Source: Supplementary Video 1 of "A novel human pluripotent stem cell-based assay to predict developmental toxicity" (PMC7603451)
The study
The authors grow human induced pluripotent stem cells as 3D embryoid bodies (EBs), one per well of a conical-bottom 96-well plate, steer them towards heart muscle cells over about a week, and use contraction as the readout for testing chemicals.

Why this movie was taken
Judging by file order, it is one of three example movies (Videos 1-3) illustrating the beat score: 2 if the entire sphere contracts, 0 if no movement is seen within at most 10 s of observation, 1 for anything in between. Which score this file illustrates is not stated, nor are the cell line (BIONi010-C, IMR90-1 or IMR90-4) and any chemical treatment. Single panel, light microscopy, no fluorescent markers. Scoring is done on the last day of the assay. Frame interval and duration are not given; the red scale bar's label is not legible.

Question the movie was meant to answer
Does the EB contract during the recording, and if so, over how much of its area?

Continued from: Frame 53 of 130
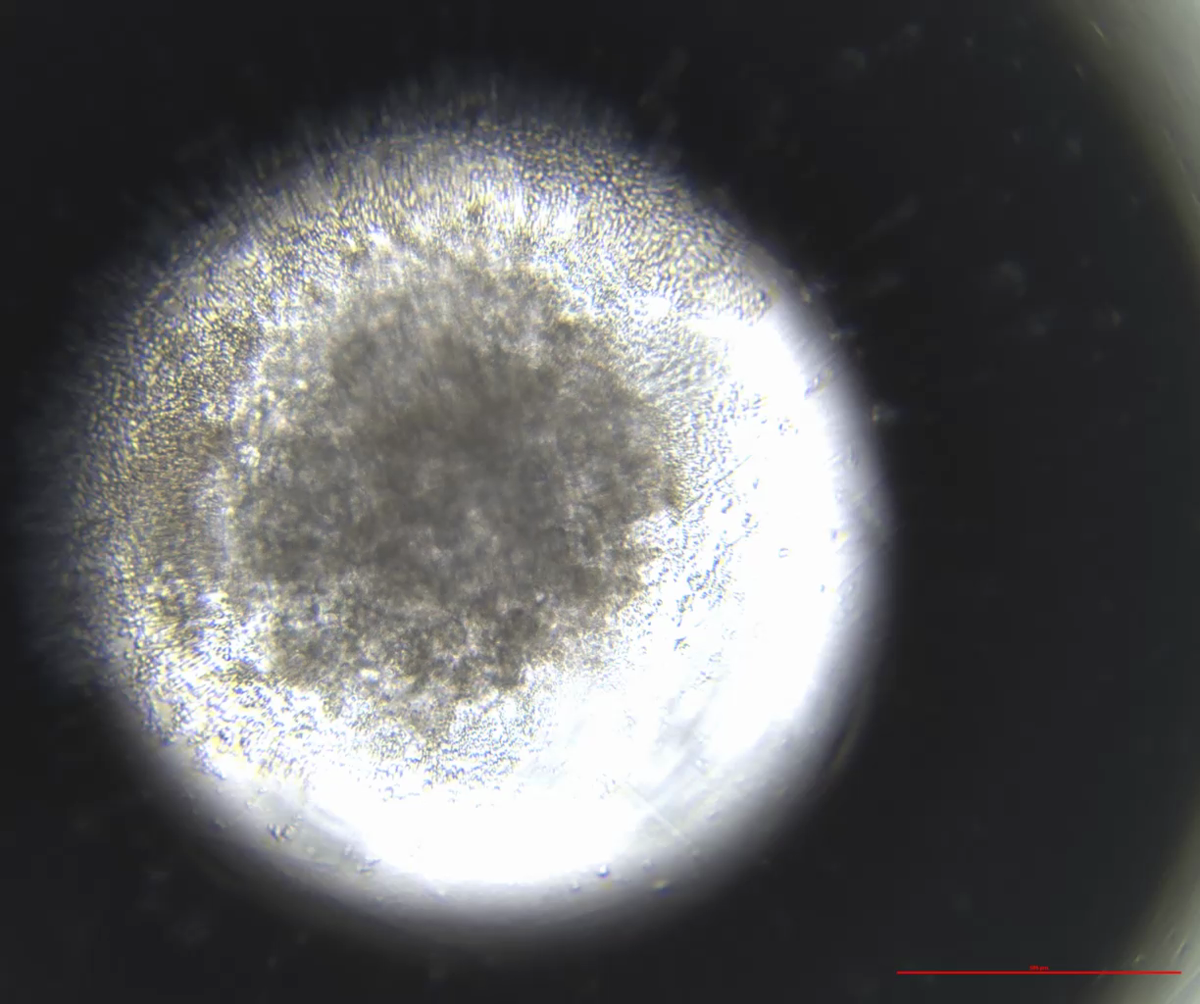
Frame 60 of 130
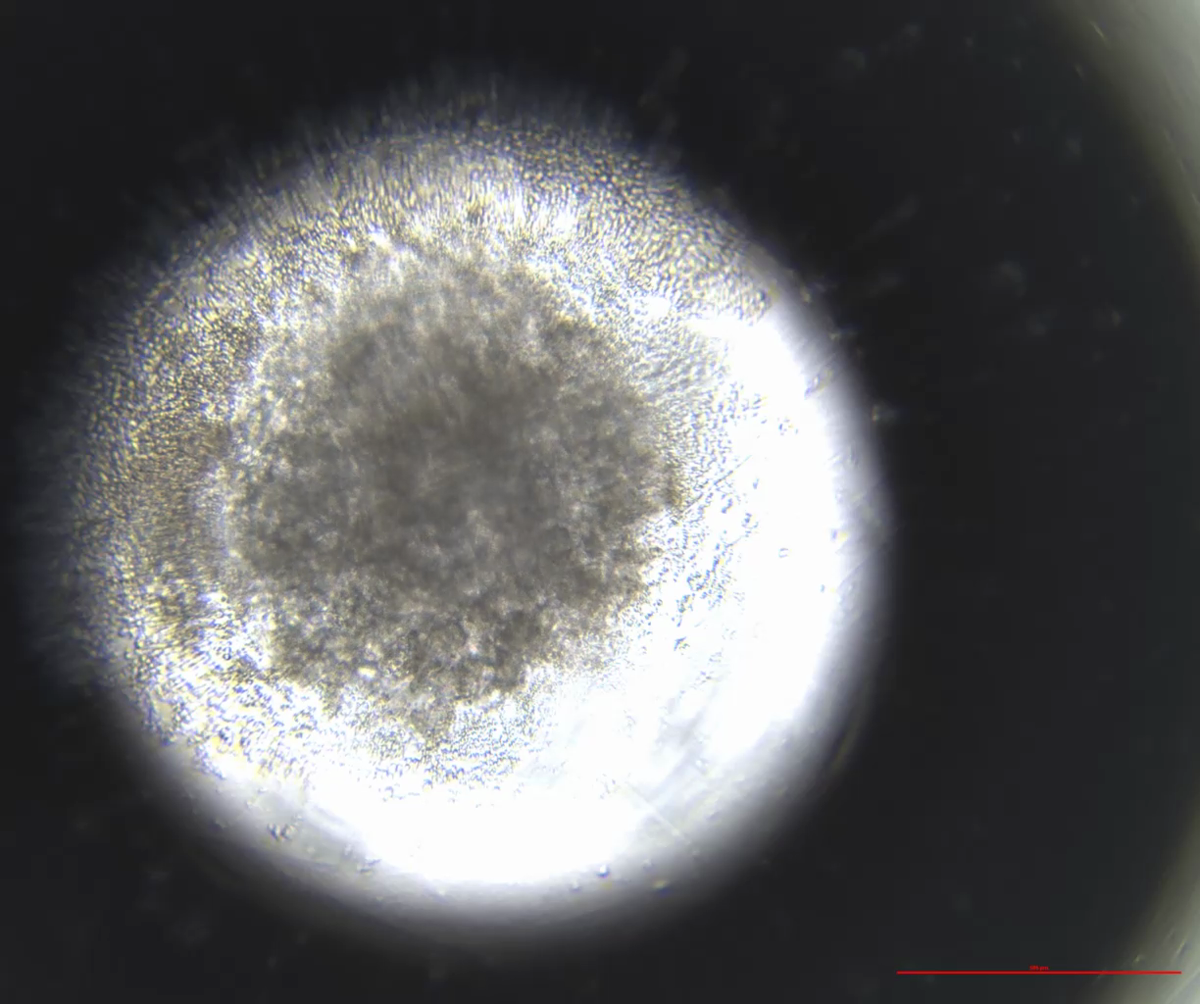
The EB's muscle stays active but weakens gradually. Over frames 54 to 57 the right flank and the left side take turns in leading. Afterwards the movement spreads more evenly and slows, and by frame 60 it is among the gentlest so far. Even then about half of the area is still shifting. The bright left-margin cluster fades around frames 54 and 55 as its flank is displaced along the margin, and is only partly restored by the end.

A slow decline fits fewer cardiomyocytes firing together or smaller calcium release per cell, and partial cancellation between neighbouring patches that shorten and stretch at different times could also contribute. There is no sharp onset at the end of the interval.

Because each region quickens and slows on its own schedule, counting beats of the EB as a whole would be misleading. What can be said is that contraction is repeated and widespread while its timing is poorly shared.

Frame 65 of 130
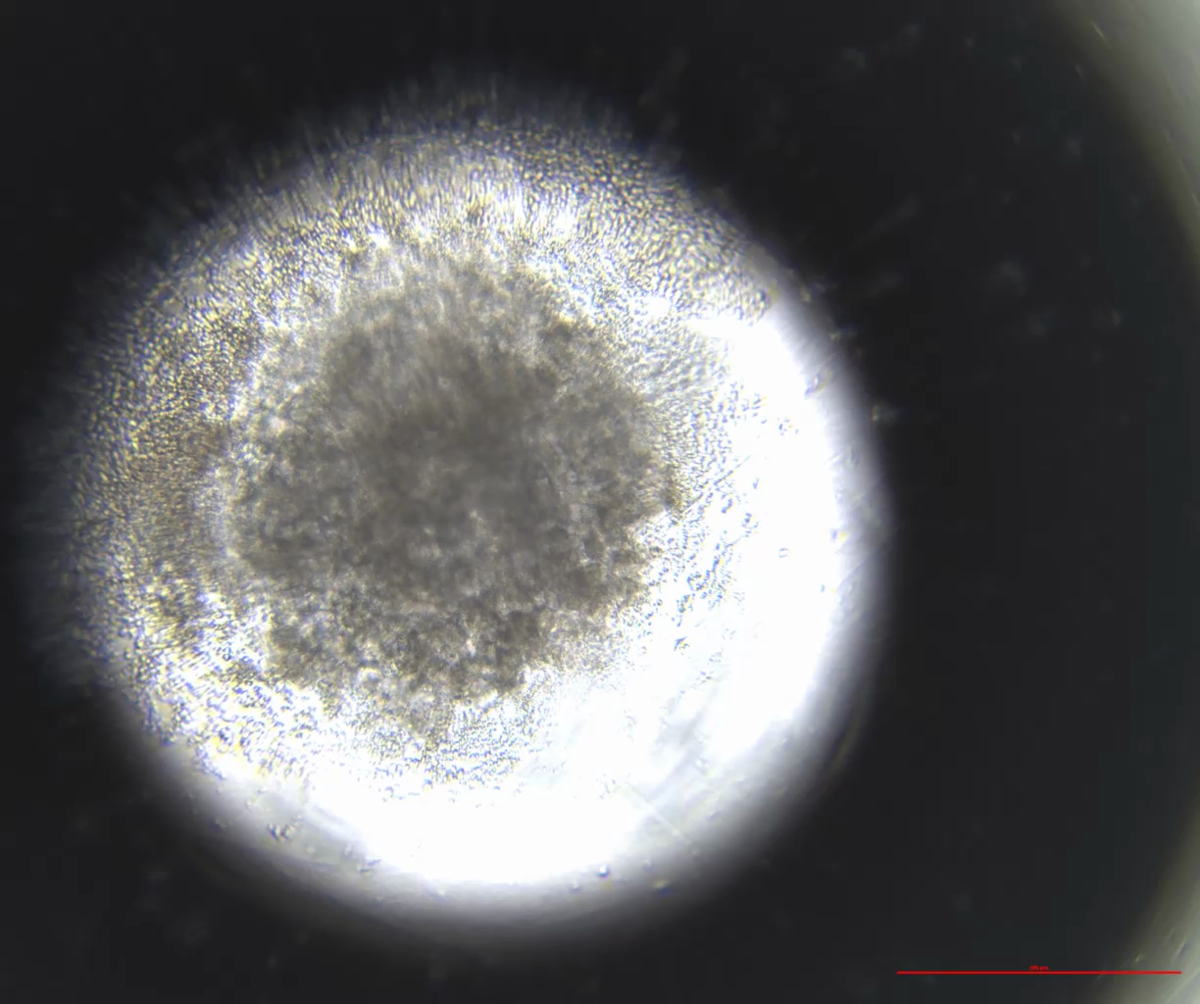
The EB's muscle picks up strength again instead of settling. Movement is gentle at first and rises to the end of the interval, with the fastest spot in the upper-left margin at frame 64 and a broad belt along the rim at frame 65. The upper-left lobe is carried downward, toward the core, by about half a percent of the EB's width over these frames, so it is being pulled while remaining a compact mass.

Tissue between the lobe and the core is probably shortening, with action potentials passing between cardiomyocytes there, and the lobe itself could be either muscle or cargo. The left-margin cluster remains recognisable near frame 63 and softens afterwards as its flank moves.

The activity rises locally first and then over a wider area, consistent with recruitment of neighbours through gap junctions, although the frames do not show electrical spread. The outline moves by only a pixel or two, and the surrounding carpet hardly at all.

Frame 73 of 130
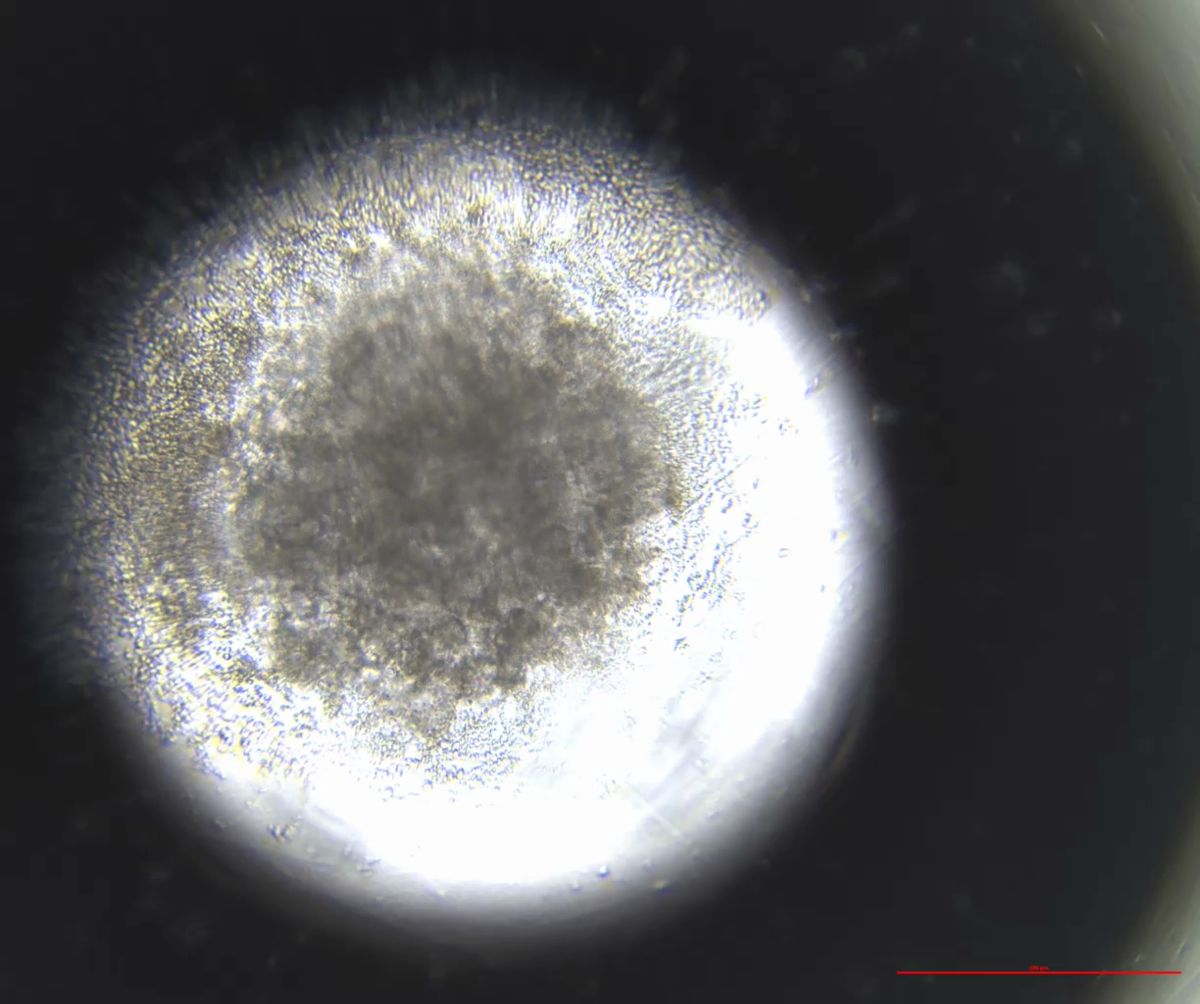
The EB comes closest so far to contracting as one. At frame 67 the thin tissue at the top and the cells at the bottom jump in the same frame step, and nearly nine tenths of the area moves. The left margin then leads over the next two frames, activity eases around frame 71, and the left flank quickens again at frames 72 and 73. By the end that flank lies slightly further inward, and the EB's face is about half a percent smaller than at the quiet points earlier.

Opposite ends moving within one frame could mean that a single wave has captured most of the muscle, or that contraction in the middle pulls on both ends at once. The synchrony is lost immediately afterwards, so if the tissue was captured, coupling did not hold it together.

The left-margin cluster stays recognisable as its flank is displaced. The EB has not rested: half of its area still moves at the gentlest step.

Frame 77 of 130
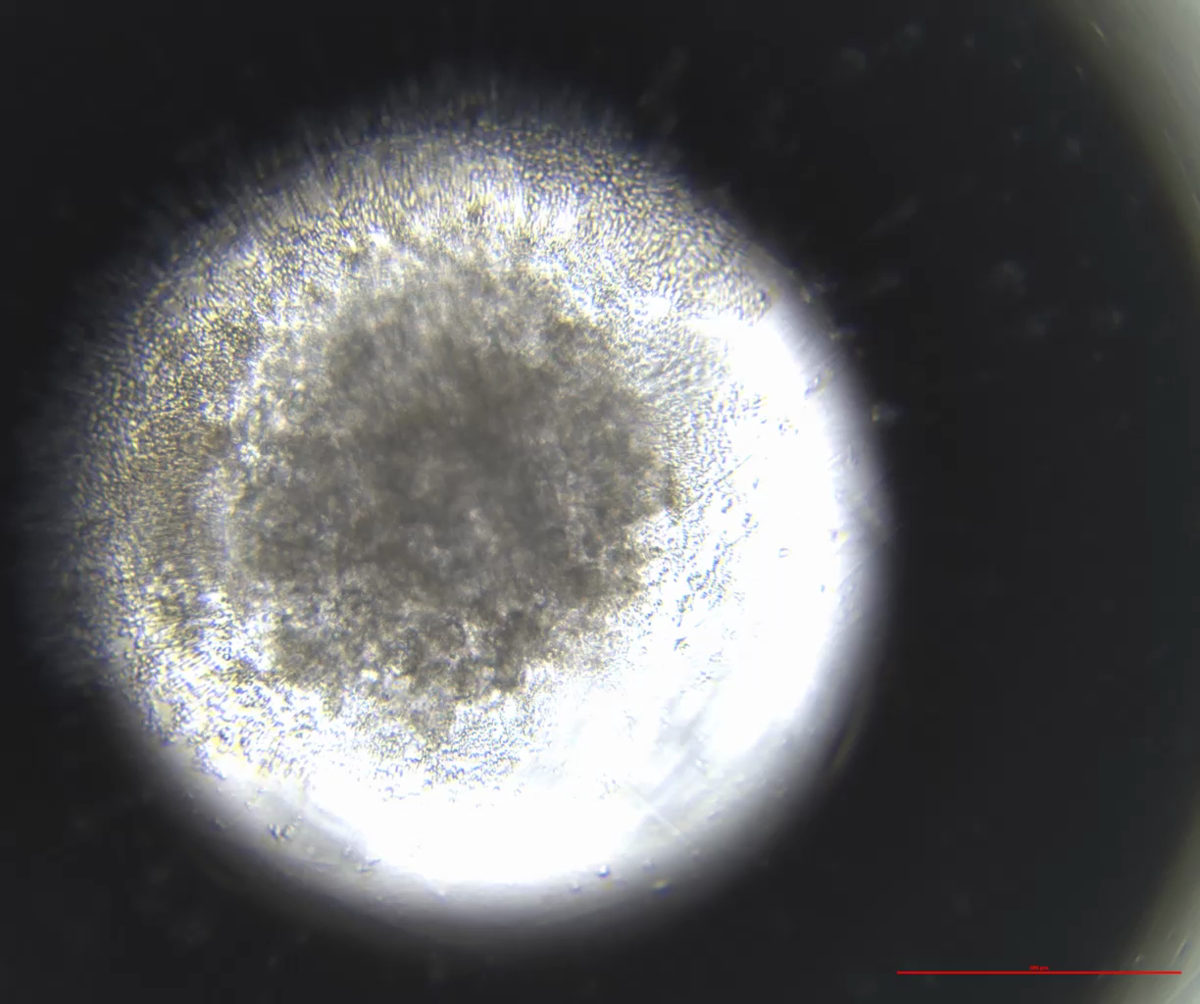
The EB's muscle is winding down. Movement weakens over these frames and no region starts a strong new contraction. The left flank, displaced inward before, eases back outward, its bright marginal cluster becomes progressively clearer, and the EB's face regains part of the area it had lost. About 40% of the area is still shifting at the last step, so this is a decline and not yet rest.

Recovery of the left flank fits cardiomyocytes clearing calcium while stretched neighbours recoil, and it makes lasting tissue rearrangement unlikely. What is unusual compared with earlier lulls is that no flank takes over as another slows. Probably fewer cells are being re-excited, as if the activity that kept returning to one region or another were dying out.

The upper-left lobe is compact throughout, as it was during vigorous movement, so it says little about the state of the muscle.

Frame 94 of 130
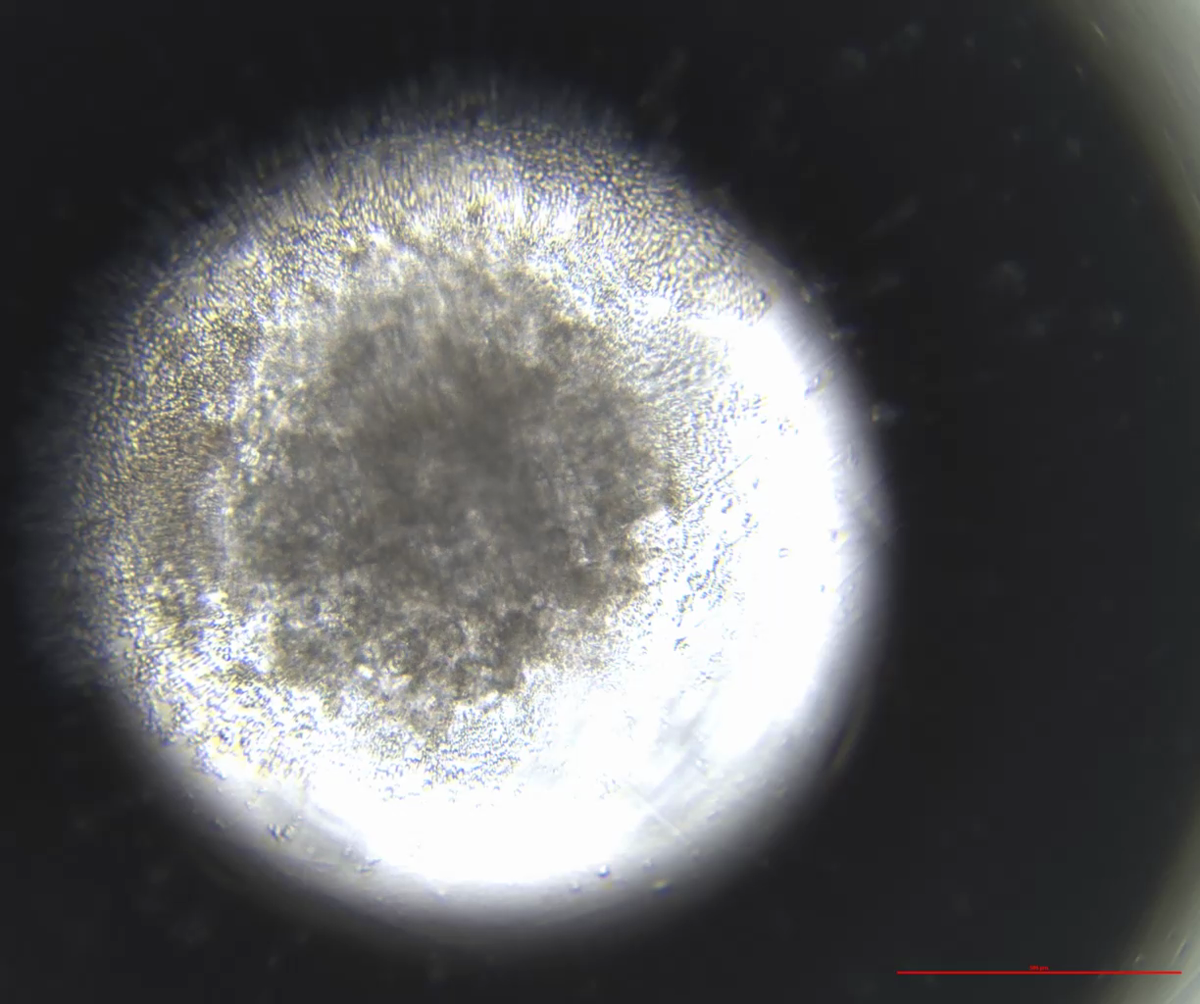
The EB's muscle comes to its first true rest and then restarts from one side. Movement decays smoothly until, around frames 83 to 87, almost none of the area is shifting. Cardiomyocytes have presumably cleared their calcium and are relaxed, and this stillness shows that the constant motion before was the tissue's own activity.

The restart begins in the lower-right rim at frames 88 and 89. It fills the right flank by frames 90 and 91 and reaches the lower cells and core at frame 92. By frame 94 the left flank, the lobe and the tissue above it move fast while the right is already slowing. A spread over about six frames, from right to left, is what excitation travelling from a pacemaker-like site through gap junctions would produce. Each part could also be pulling on the next, and the lag would then be partly mechanical.

The left flank is first pushed outward and then begins to swing back, as expected if muscle on the right shortens before muscle on the left.

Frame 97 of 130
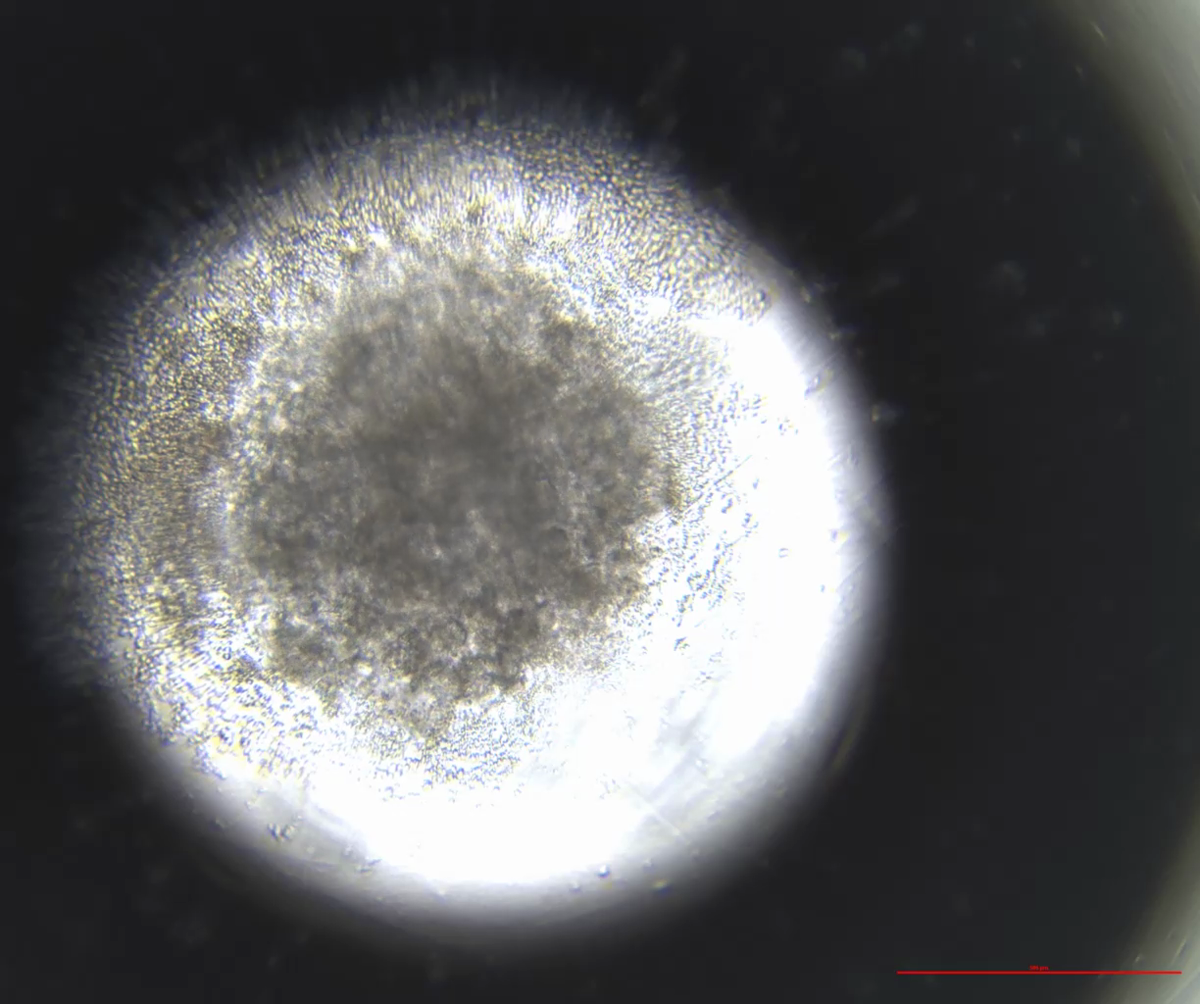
The wave that began on the right reaches its strongest expression on the left. At frame 95 the left flank, the lobe and the core move faster than at any earlier point, while the right and lower-right flanks have already slowed. The left flank swings inward by about one percent of the EB's width from its outward position, and its bright marginal cluster dims as it is displaced. Over the next two frames the speed falls by half, but the flank is still held inward at the end.

The left side had been pushed outward just before, so it now probably shortens actively and is not merely recoiling. Calcium release in its cardiomyocytes would pull the margin in, and the late timing matches its position at the far end of the spread.

This is the best evidence so far that both flanks contain muscle and that excitation can pass between them, although electrical activity itself is not visible. The contraction involves most of the EB, in sequence and not at once.

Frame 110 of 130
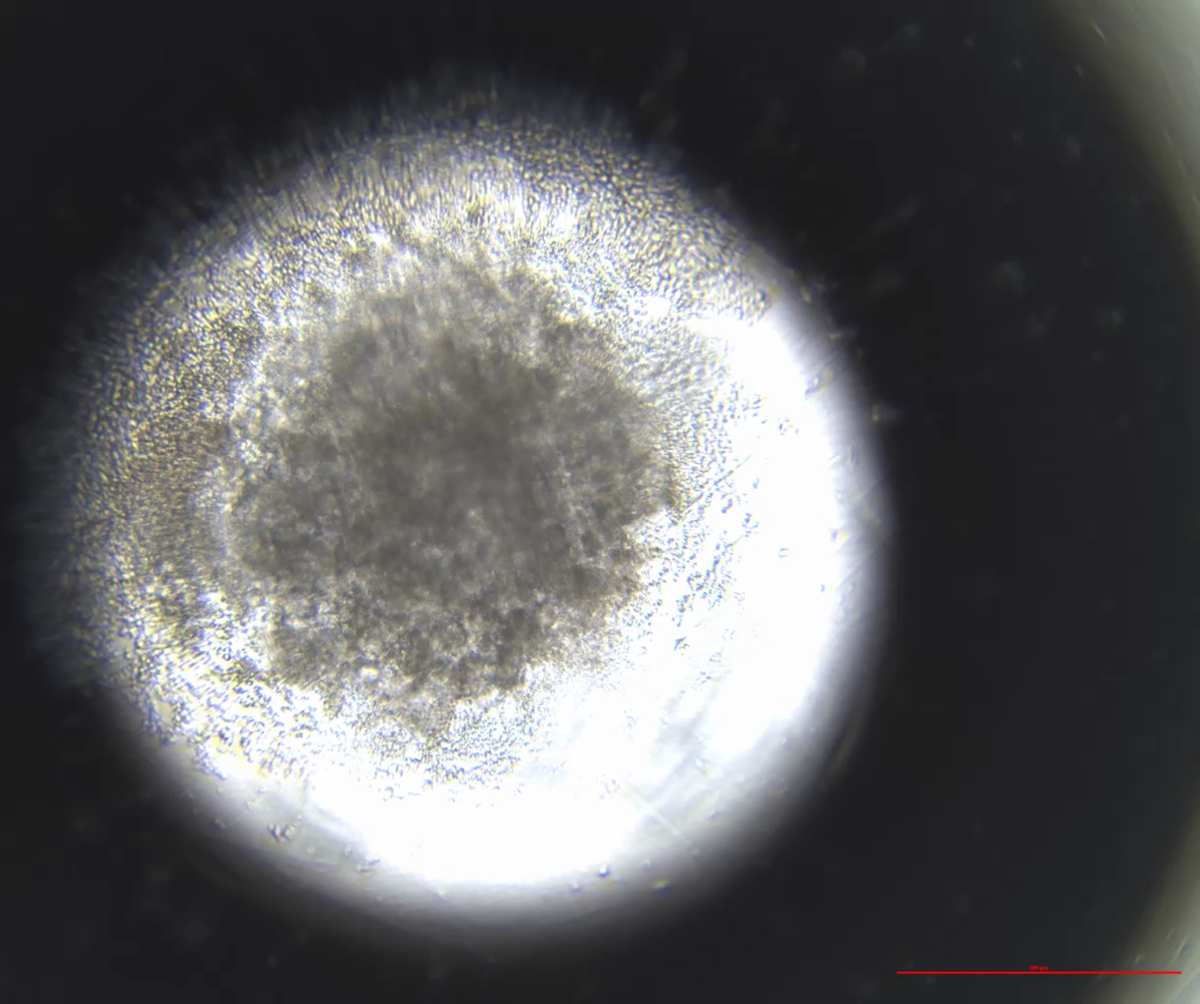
Contraction becomes confined to one side of the EB and then restarts on the other. From about frame 98 to 106 the left flank, lower-left cells and upper-left lobe keep moving, with the left cluster shifting back and forth, while the right flank, lower-right rim and core are nearly still. Part of the muscle therefore stays active while another part rests, which is plain evidence of local contraction. The left group could have its own pacemaker-like cells, or a wave could be circling within it. Spontaneous circulating waves are known in rings made from human iPSC-derived cardiomyocytes (PMC7070090), but no circuit is visible here.

At frames 108 and 109 the thin tissue at the top jumps, and at frame 110 the right flank is pulled inward. The left cluster, by now crisp again, is little disturbed until the last step.

The quiet right side shows that dragging by active muscle does not carry across the whole EB, so movement of a region usually means muscle in it or close to it.

